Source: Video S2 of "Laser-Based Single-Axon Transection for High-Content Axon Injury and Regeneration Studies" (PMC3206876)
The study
The authors use a focused picosecond laser (1.064 µm, 6 ps pulses, 5 to 7.5 nJ, 5 s exposure) to cut single processes of cultured RGC-5 cells, a retinal neuronal line given a neuron-like shape with staurosporine (316 nM). They film the cells for up to 26 h and track the cell bodies by software.

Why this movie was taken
It is one of several example movies of how individual cells respond after one process is cut. Transmitted-light bright field, single panel, living unlabelled cells at 37°C on poly-D-lysine-coated glass; no fluorescent marker. An arrow in the first frame marks the injury site. Black dots drawn later are probably the tracked path of the cell body, as described for Video S1. Other printed words and arrows are the authors' annotations. Each cell was imaged about every 5 to 10 min; the clock in the last frame reads 960.716 min, and the first frame has no clock. No scale bar.

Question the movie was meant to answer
What happens to the cut process and to the cell body in the hours after laser injury?

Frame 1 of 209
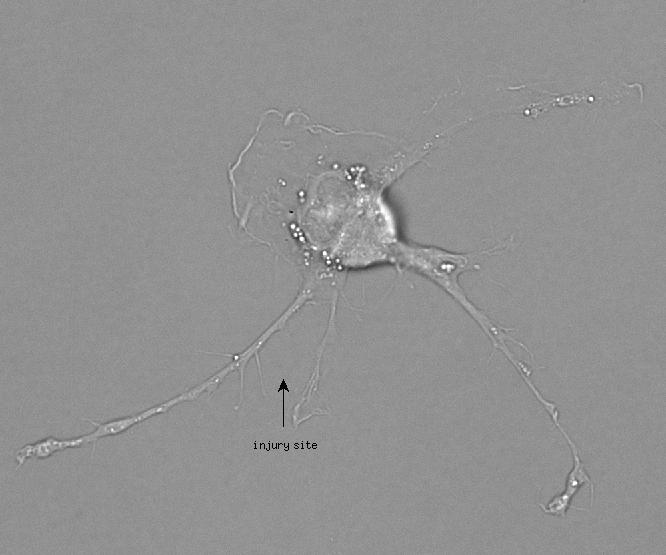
This RGC-5 cell has been pushed by staurosporine, a broad kinase inhibitor, from a spread shape into a neuron-like one: a rounded soma holding an oval nucleus, with several long processes. In such cells microtubules are thought to stiffen each process and carry cargo, while actin drives the tips and side filopodia and, with myosin, generates tension. The processes anchor to the poly-lysine, so the soma probably sits where their pulls balance. Cutting one tests whether the membrane reseals, whether the stump retracts or regrows, whether the severed part degenerates, and whether the soma shifts as tension is lost.

The cell looks intact and well attached. Two long processes end in granular, swollen tips, a thinner one runs the opposite way, and a short, slender one lies beside the likely target. A thin lamella with a folded edge spreads from one side of the soma, so the cell is not purely neurite-bearing. Refractile granules, probably lipid droplets or vacuoles, cluster around the nucleus and dot the processes. The arrow appears to indicate the proximal part of the thick process bearing fine filopodia. That shaft is still continuous, without beading or a gap, so this is either before the cut or before any visible response.

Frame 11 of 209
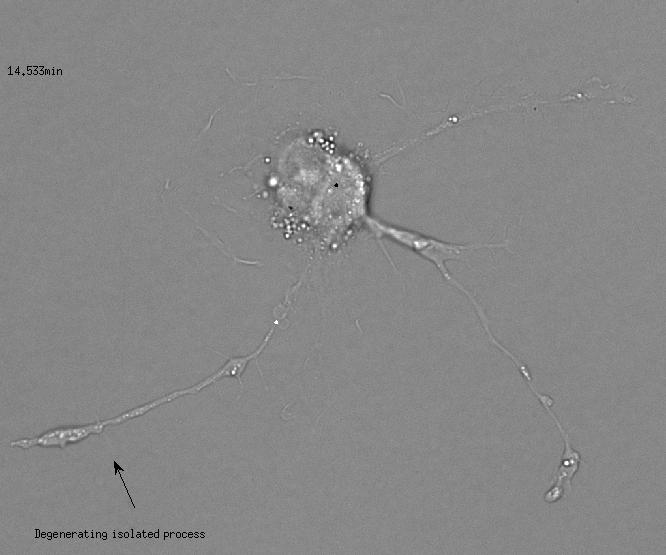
The cell is reacting as a whole to the cut, not just at the lesion. By 14.5 min the proximal part of the thick process has collapsed to a faint, broken strand with round membrane blebs. The distal segment is still attached to the glass and continuous, but now has swellings at its filopodia-bearing stretch and near its tip. The authors label it as degenerating, and this looks like an early stage, not fragmentation.

The soma has rounded up. Its lamella has lost contrast, but curved strands still trace an edge well out from the soma, so it has probably thinned rather than fully withdrawn. The short slender process is largely gone, and the intact process toward the other swollen tip has thinned. Calcium entering through the torn membrane probably drives this, by dismantling microtubules and activating calpain and actomyosin. A laser shock that loosened adhesions could contribute. The soma has shifted relative to the process tips, but not cleanly away from the cut, so rounding may explain much of it. Everything before this state is a single held image, so the order of these events is unresolved.

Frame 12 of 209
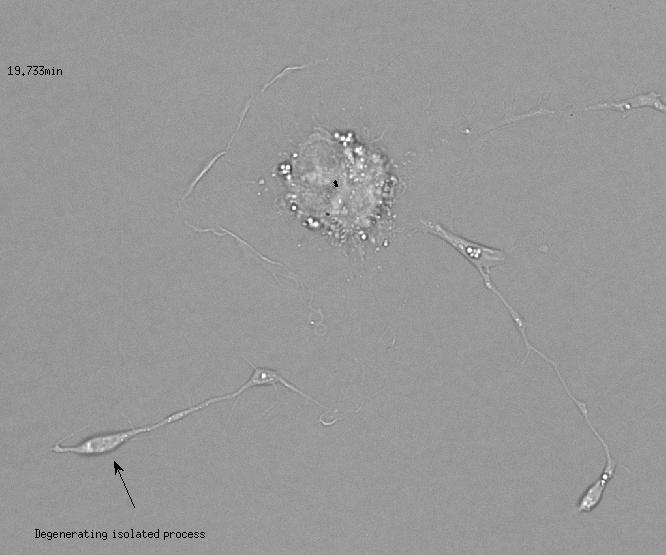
The soma is being pulled apart from the thick, unlasered process as well as the one the laser cut. By 19.7 min the thick process ends in a tapered tip beyond a new gap, with at most a faint membrane thread back to the cell, and the base of the thinner process has dimmed into beads. A thread or thin sheet too faint for bright field at this focus could still bridge either gap, so this shows severe thinning near the soma but does not prove that the processes have broken.

The field itself has shifted, as the blebs left at the lesion show. Measured against those blebs, the soma moved slightly away from the thick process while that process's near end recoiled outward, each by roughly a tenth to a fifth of the soma's width, as expected when a tensed link yields. Calcium-driven contractility and a calpain-weakened cytoskeleton are probable causes, though staurosporine stress or laser-loosened adhesion could contribute.

The lasered distal segment has pulled free of the blebs, its near end swung aside and curled, and its far tip has drawn in slightly. It is contracting and losing adhesion, but has not fragmented.

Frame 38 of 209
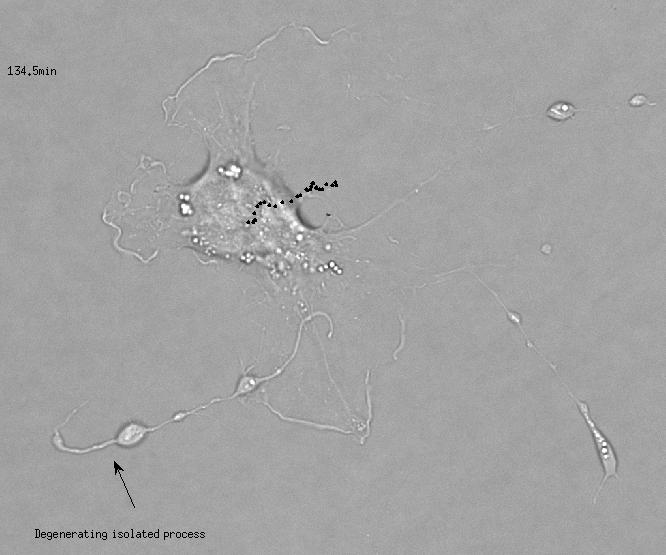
The cell has survived, and its soma is flattening and crawling. The thick central body stayed round until about 59 min, although when focus lies near the glass a very thin lamella is visible around it from about 46 min. By about 72 min a smooth concave edge, probably an actomyosin arc, formed between attachment points, and by 134.5 min the soma had sent out new protrusions. It has moved by nearly its own width away from the two unlasered processes, toward the cut side. Simple recoil does not explain so late a movement, so active migration is more likely.

Both unlasered processes persist. The thin one runs into the soma's concave corner. The granule cluster at the base of the thick one left it after about 81 min, crossed the apparent gap, and reached the soma's edge by about 125 min. That suggests the two still share membrane or cytoplasm, with retrograde transport carrying the granules along a thin bridge.

The lasered segment has thinned into a beaded strand with lemon-shaped swellings, yet is not fragmented. A hooked extension from its near end, growing since about 100 min, now arches up to the edge of the soma's thin lamella. This may be sprouting, although fusion is not shown.

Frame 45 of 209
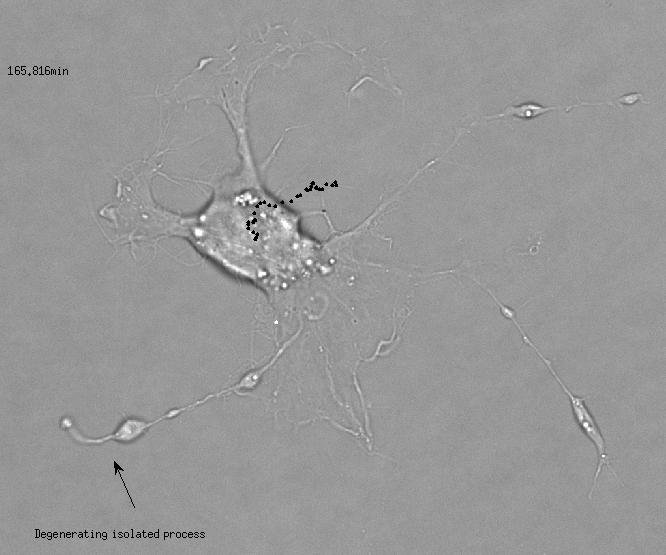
The cell is converting its respread lamella into new processes. Over about 31 min, two broad sheets on the side away from the unlasered processes have narrowed into stalks. Each ends in a ruffling, filopodia-fringed fan that resembles a growth cone, and smooth concave edges lie between them. Actin polymerisation probably keeps the fans spreading while myosin draws the edges in and microtubules bundle in the stalks. The soma has become more compact and slowed, so pulling in opposing directions may now be restraining its migration.

The link to the thinner unlasered process now looks thicker and continuous, and its lemon-shaped swelling has moved steadily toward the soma while the outer one barely shifted. A thin strand can also be followed from the soma along the thick unlasered process. Both strengthen the case for surviving membrane continuity, with retrograde transport or traction moving the contents.

A third, fan-like lamella now underlies the lasered segment's near end. The hook curled back into a small ring on this lamella, while the strand behind it straightened toward the soma. The segment is therefore already touching or overlapping the cell, though bright field cannot separate adhesion from fusion. The segment's far tip has retracted into a bulb, still without fragmenting.

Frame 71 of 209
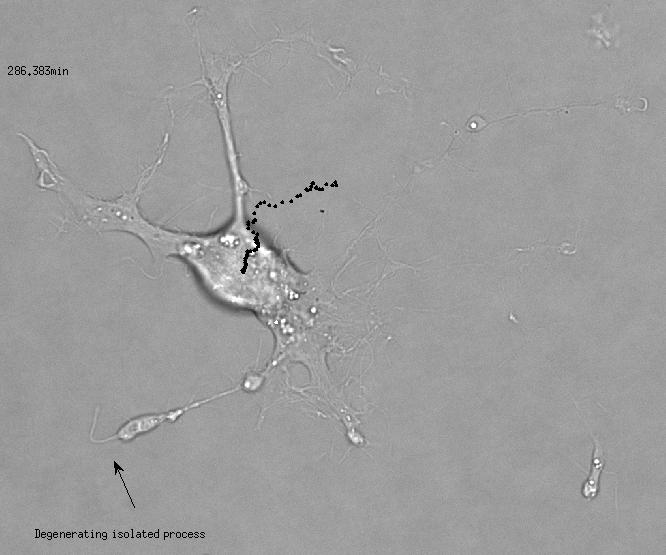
The cell is consolidating its new processes while keeping its old ones as thin strands. Of the two stalks from the previous note, one has straightened and lengthened. The other has filled the gap between its two arms and grown into a broad, branched process with a longer reach, probably as microtubules invade and bundle behind the actin-rich tips.

The soma has crept toward the lasered segment, whose inner swelling hardly moved. From about 250 min a smooth concave edge ran between them, and the segment's strand is straighter, so the two appear to be mechanically coupled. Adhesion or overlap could explain this; cytoplasmic fusion is still unproven. The segment's far bulb has drawn into its outer swelling, leaving a fine thread, probably a retraction fibre.

Both unlasered processes persist. The thick one has thinned to a strand ending in a granular swelling, and it can be followed from that swelling to the soma around 221 to 245 min before focus hides it again. The thinner one's main swelling moved inward until about 210 min, then stalled. A smaller bead ahead of it flattened and vanished between about 221 and 226 min, while the strand itself remained, so contents were redistributed or taken up without loss of the process.

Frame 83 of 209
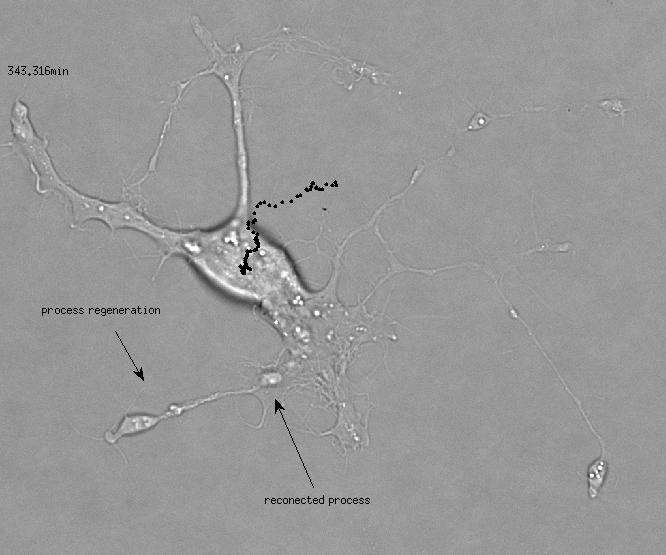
The lasered segment has stopped collapsing and is probably being taken back into the cell. Its inner swelling now sits against the soma's lamella amid fine filopodia, and its strand has thickened and become more even. The authors stop calling it degenerating and label it reconnected and regenerating. Fusion would restore cargo supply and explain the thicker strand, but the shorter outer swelling could also have supplied material, and bright field cannot separate fusion from tight adhesion. The far thread curled into a loop, then drew into a small knob, so outward regrowth is not yet visible.

The soma has nearly stalled, while the broad process keeps a ruffled tip and has extended slightly. Both unlasered processes are plainly still joined to the soma side: from about 291 min, whenever the glass is in focus, continuous strands run from the soma's branched edge to each swollen tip, and a short cross-link joins the two strands near the soma. Their whole length brightens and dims together with focus, so the fading is optical. These are the original processes kept as thin tethers, probably with residual microtubules and membrane supply, rather than new branches finding dead fragments.

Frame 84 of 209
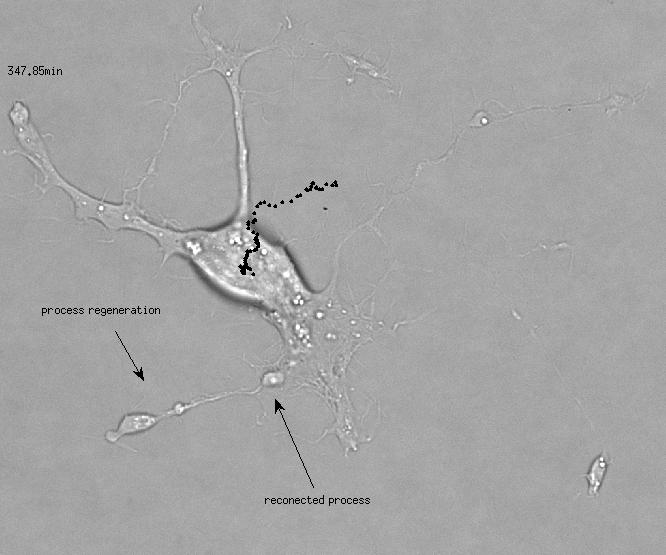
The cell is essentially holding its shape over these 4.5 min. The soma keeps its outline and granule clusters, with the newest track point only a small step from the rest, and both large new processes stay in place. The straight one and the broad one are probably now stabilised by bundled microtubules, with activity confined to their fine filopodia.

The lasered segment stays against the soma's lamella, its inner swelling still a distinct, rounded body rather than merging. That fits lasting contact or a mechanical link, but shows no mixing of contents. Its outer end has not visibly grown.

The strands to both unlasered processes have dimmed together, along with the fine branches of the new processes, so a focus shift is likelier than simultaneous retraction. The lasered strand also looks thinner here, so the thickening I took as a sign of restored supply may be partly a focus effect.

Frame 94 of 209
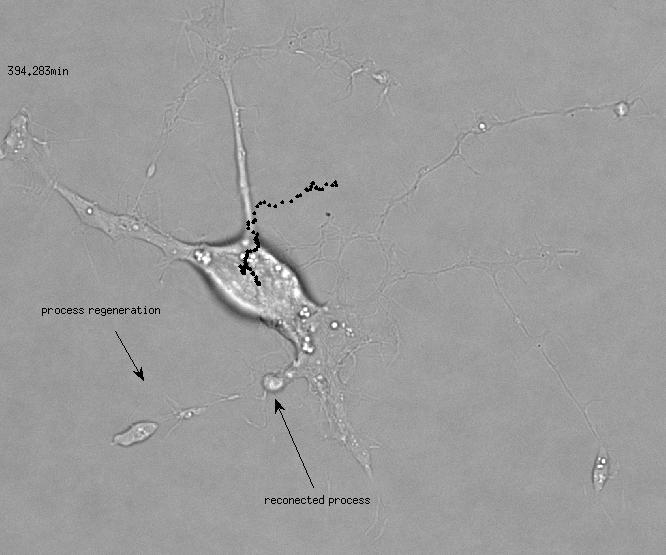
The cell may be losing the cargo route it seemed to have regained to the lasered segment. The inner swelling stays joined to the soma's tail by a short neck, but the strand beyond it thinned until, by about 380 min, it ended in a taper short of the swelling. Fine threads here fade with focus, so a thin membrane tether could remain. The middle bead elongated and crept toward the soma before the gap appeared, which suggests local thinning under tension rather than recoil. My idea that the whole segment was being taken back now holds, at best, for its inner end. The outer swelling took in its terminal knob but hardly moved, so outward regrowth is still not visible.

The soma has crept toward that side, its granules moving with it, and become more compact. The fan beside the swelling has narrowed and lengthened into a taper, probably another process being formed by actomyosin and microtubules.

The strands from the soma to both unlasered processes can still be followed to their swollen tips, so the cell keeps these tethers while it remodels the lasered side.

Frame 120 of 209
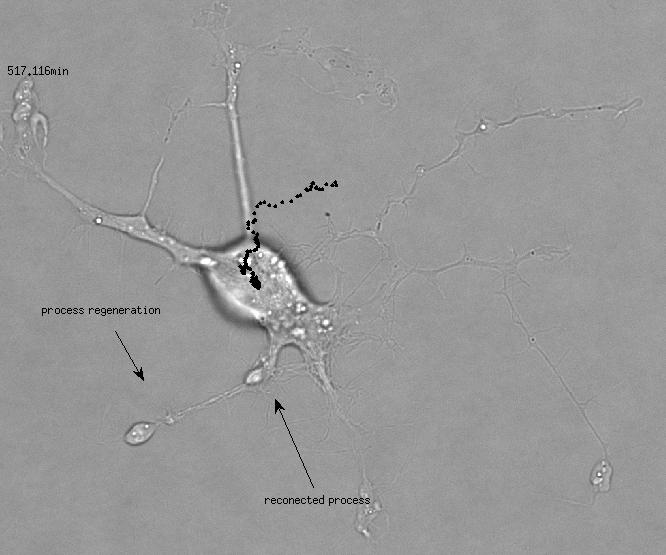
The cell now holds the lasered segment on a sturdier connection, so my suggestion that it was losing this cargo route was wrong, or at most described a brief lapse. By about 422 to 431 min a strand spanned the apparent gap. It then thickened and stayed visible, while the soma's neck became a stalk and the inner swelling became a spindle drawn slightly outward. The middle bead shrank and crept away from the soma by about the same distance as the inner swelling. The pair moving together fits a shift of the whole strand under tension, though outward transport could add to it. Shared cytoplasm is more plausible now but still unproven. The outer swelling rounded up and drew in its tail without net advance, so the repair is in the shaft, with no clear outward regrowth.

The soma barely moved, though granules gathered at its base near the stalk. The tapered process beside it lengthened quickly until about 436 min, then slowed with a swollen tip. The broad process slimmed, and the strand that already bridged from its shaft to the head of the straight process straightened, suggesting tension and microtubule bundling are consolidating the new arbor.

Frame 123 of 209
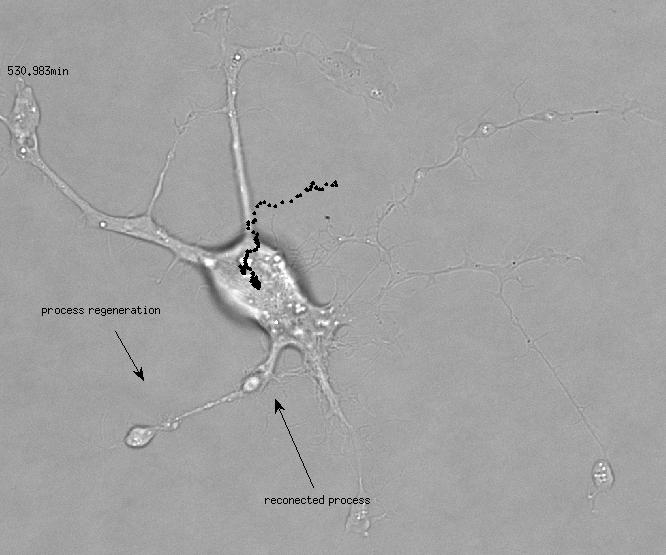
The cell is holding its rebuilt shape over these 14 min, with remodelling confined mainly to process tips. The soma and its granules stay almost still. The broad process's ruffled fan has narrowed into a compact bulb, and the tip of the tapered process has rounded up with little net advance. Both fit growth-cone pausing, in which actin-driven protrusion wanes, probably while myosin gathers the edge inward.

The lasered segment keeps its mechanical link to the soma: the stalk runs more smoothly into the inner swelling, which has crept very slightly outward relative to the field. The strand beyond remains visible throughout, strengthening the case for a lasting connection without showing shared cytoplasm. The middle bead and outer swelling make no clear net advance, so outward regrowth is still absent.

The strands to the unlasered processes nearly vanished at 526 min, then reappeared along the same paths by 531 min. Focus, rather than pruning and regrowth, best explains that flicker.

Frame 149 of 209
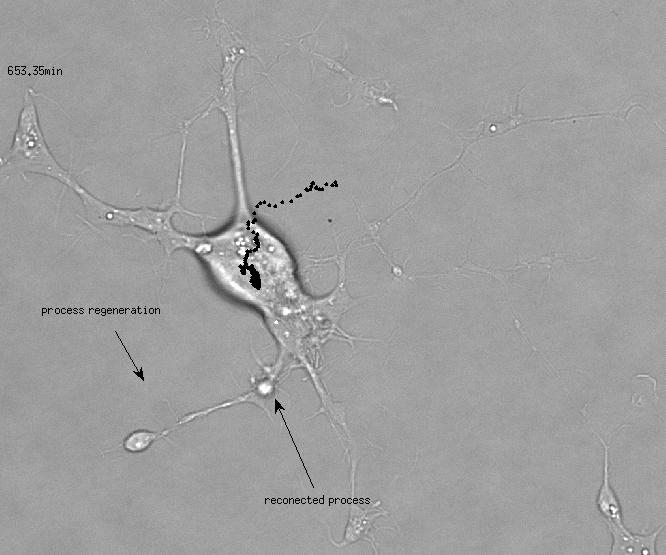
The cell is reinforcing its join to the lasered segment by extending its own granular lamella along the stalk. That lamella has filled much of the arch between stalk and tapered process, and from about 592 min the inner swelling crept back toward it, reversing its earlier outward drift, while the outer swelling stayed put. The swelling also changed from a smooth spindle to a compact, refractile body fringed with filopodia. Local actin assembly there probably means the segment is alive and being resupplied, though filopodia from the soma's lamella could overlap it, so fusion is still unproven. The outer end makes no lasting advance, so growth remains at the join.

The soma hardly moves. The broad process has flattened, with filopodia along its shaft, and its bulb has re-spread, so my growth-cone pause was temporary.

The unlasered processes carry material as well as tension. A swelling travelled along the thin one toward the soma from about 578 to 625 min and stopped at its junction with the cross-link, and a compact refractile body then formed where the cross-link meets the thick one. Movement like this needs a continuous process, though it does not show which motors act. The thick process's granular tip became a spindle and shifted away from the soma as vacuolated material, possibly a neighbouring cell, appeared beside it. It may be pulled or still motile.

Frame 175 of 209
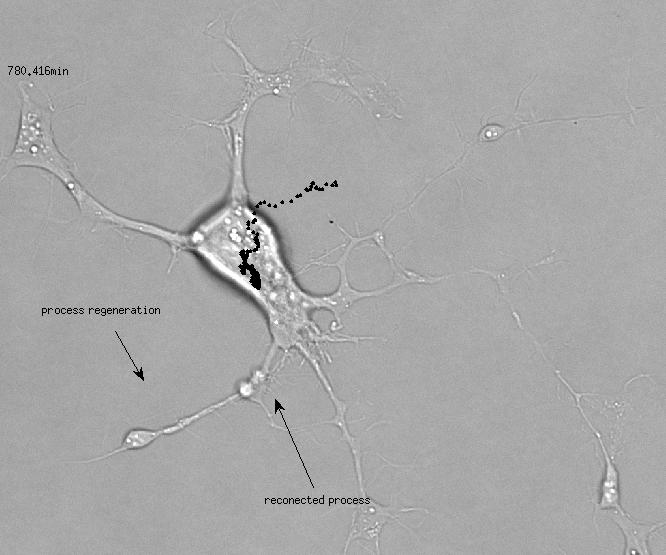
The cut segment is being supplied and is probing outward, but its shaft is not lengthening. Its outer swelling, rounded until about 697 min, became spindle-shaped and sent out a fine taper, longest at 780 min. The swelling itself edged slightly toward the soma, so this is a filopodium-like extension, probably actin-driven, rather than net regrowth. I previously confined growth to the join; protrusion now also occurs at the far tip. The strand leading there has thickened, and the inner swelling moved outward with a second refractile body on its soma side. That order fits cargo passing outward from the soma. Continuous cytoplasm is now more likely, though no marker proves fusion.

The rest of the arbor is being tidied. The broad process slimmed to a smooth shaft by about 697 min, while the base of its side branch slid toward the soma and the strand zipped alongside the straight process, probably through adhesion and tension. The straight process's tip spread into branched lamella.

The thick unlasered process is recovering too. Its strand, never clearly lost, thickened and gained spindle-shaped beads after about 740 min, while the refractile body at its junction with the cross-link flattened into the shaft. Cargo moving out from the soma side would explain both, although a neighbouring cell now overlaps its tip.

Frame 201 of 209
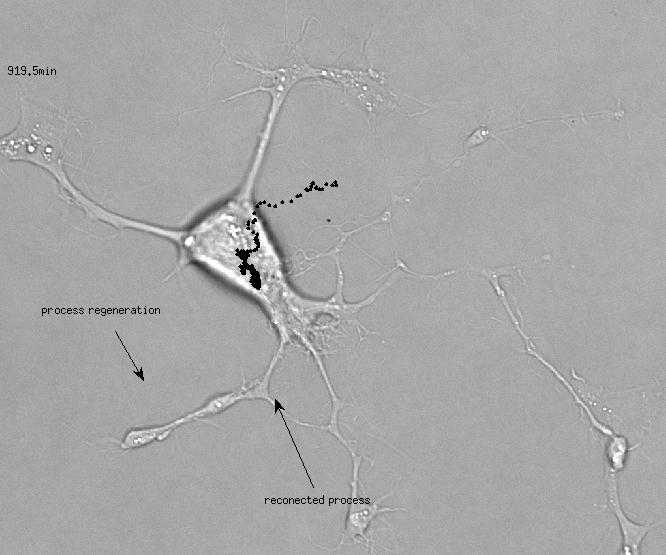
The cell is absorbing the lasered segment into its arbor as an ordinary process. Its inner swelling did not simply empty: its refractile core moved outward along the strand, covering about a quarter of the distance to the outer swelling. After about 897 min it dimmed and stretched into a spindle within a broad shaft that runs smoothly into the stalk. Material travelling outward along a supplied shaft would do this, so shared cytoplasm is more plausible still, though unproven. A triangular web at the bend, with a thread to the tapered process, suggests that actomyosin tension now holds the joint between two anchors.

The outer swelling elongated but did not advance. Its fine taper repeatedly lengthened, curled and shortened, as an exploring filopodium would.

The soma's tail narrowed while its body barely moved. The straight process became a single smooth shaft leaning toward the thin unlasered process, and from about 866 min its fan sent a thread to that process's strand.

The thick unlasered process grew into a sturdy, partly doubled shaft, and its granular tip moved toward the soma, fastest after about 897 min, reversing its earlier shift. Its own contraction or transport probably does this, though an overlapping neighbour could also pull or add to the shaft.

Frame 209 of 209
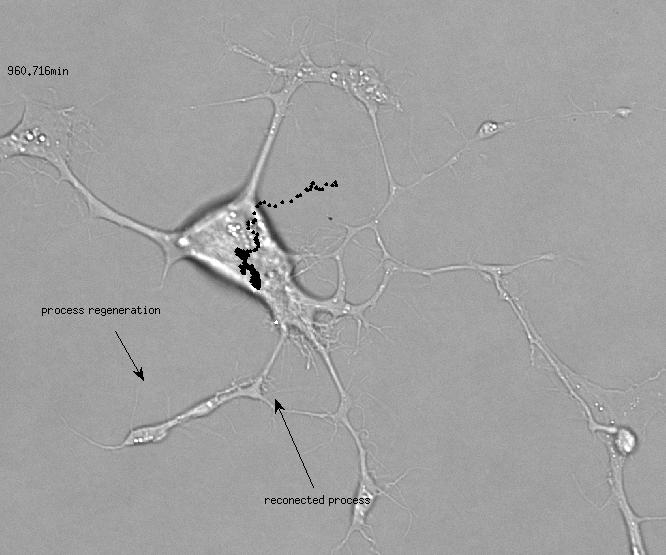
The cell is still remodelling its rebuilt arbor, and the lasered segment keeps probing outward. A long, curved taper again extends beyond its outer swelling, which barely advances, so the outgrowth remains intermittent and confined to the tip. Actin and membrane probably extend this filopodium without the shaft following. The spindle in the shaft stays distinct and edges a little further outward. The thread from the bend to the tapered process has straightened, and that process's terminal bulb has become a spindle, consistent with tension and redistributed contents.

The straight process's granular fan is now joined by a clear thread to the strand of the thin unlasered process. That strand, the fan's thread and the cross-link to the thick process form one branched network on that side of the soma. Contact is clear, but whether these parts share cytoplasm is not. The thick process's tip has largely stopped moving inward.

With its soma nearly stationary, the cell ends having survived, built new processes, retained both unlasered ones and kept a lasting join to the severed one. Cytoplasmic fusion is plausible but would need a diffusible marker to prove.

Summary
Process tension, adhesion and a rebuildable cytoskeleton set this RGC-5 cell's shape. By 14.5 min after injury, the lasered process had collapsed near the soma and the soma had rounded, its lamella thinned to a faint sheet. By 19.7 min the base of a thick, unlasered process had thinned until it seemed broken, but later frames show that both unlasered processes survived as thin strands. Calcium entry, contractility and weakened adhesion probably drove this.

The cell body stayed round until about 59 min, then flattened and crawled toward the cut side by 134.5 min, while granules from the thick unlasered process travelled into the soma. By 166 min, lamellae had narrowed into stalks with growth-cone-like fans, which became the new arbor, probably through actin protrusion, myosin contraction and microtubule bundling.

The lasered segment beaded and shortened but did not fragment. Its near end met the soma's thin lamella between about 134 and 166 min, and by about 343 min its inner swelling lay against the soma. Its strand thinned around 380 min, spanned the gap again by about 422 to 431 min, and later thickened. The inner swelling's refractile core then moved outward, and after about 897 min it stretched into a spindle within a smooth shaft. A fine taper at the outer tip lengthened and shortened repeatedly while the outer swelling did not advance. The soma had largely stopped moving by then.

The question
The movie answers partly. The cut process loses its near part (frame 11), then its isolated segment beads and retracts (frames 12 to 38), touches the soma's lamella (frames 38 to 45), is mechanically coupled to it (frames 71 to 84), and becomes a continuous-looking branch (frames 120 to 209). Late outward activity is tip probing without net regrowth (frames 175 to 209). The cell body rounds, survives, respreads, migrates toward the cut side and grows new processes (frames 11 to 45), then nearly stalls. Its unlasered processes thin, persist, and in the thick one's case recover (frames 175 to 201).

The first minutes are unresolved because everything before 14.5 min is one held image. Bright field cannot show cytoplasmic fusion, strands here appear and vanish with focus, and there is no uninjured control to separate injury responses from staurosporine effects or ordinary motility. RGC-5 stocks from the originating laboratory proved identical to 661W mouse photoreceptor cells (PMC3762563), so this is a model of process repair rather than of a true ganglion-cell axon.

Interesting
The severed segment survived and became shaft-like. Survival alone does not show fusion: in Video S1 of the same paper a severed segment also stayed largely unfragmented for many hours, but it bubbled by about 474 min and had broken by 852 min. Here the swelling instead passed its contents outward, which fits resupply. Severed fragments do fuse in C. elegans (PMC10167995), but such resealing has not been observed generally in vertebrates (PMC7382949). Photoactivate a diffusible fluorescent protein in the soma and see whether it enters the segment, with a membrane dye to mark the junction.

An unlasered process seemed to break within about 20 min, yet its granules later crossed the apparent gap into the soma. The thinning and recoil are clear, and a surviving thin bridge is likely. A spreading calcium and contractility signal is my guess. Image calcium, and compare low-calcium medium, calpain or myosin inhibition, and off-target laser exposure.

Both unlasered processes persisted as thin, cross-linked strands that carried swellings, and the thick one later regained a sturdy shaft. They may act as tethers that let the cell reuse old processes cheaply. I am fairly sure of their persistence, but less sure that the thick shaft is all this cell's, because a neighbouring cell overlaps its tip late on. Use mosaic membrane labelling to identify each strand's owner, and cut one tether to see whether the thick shaft still recovers.

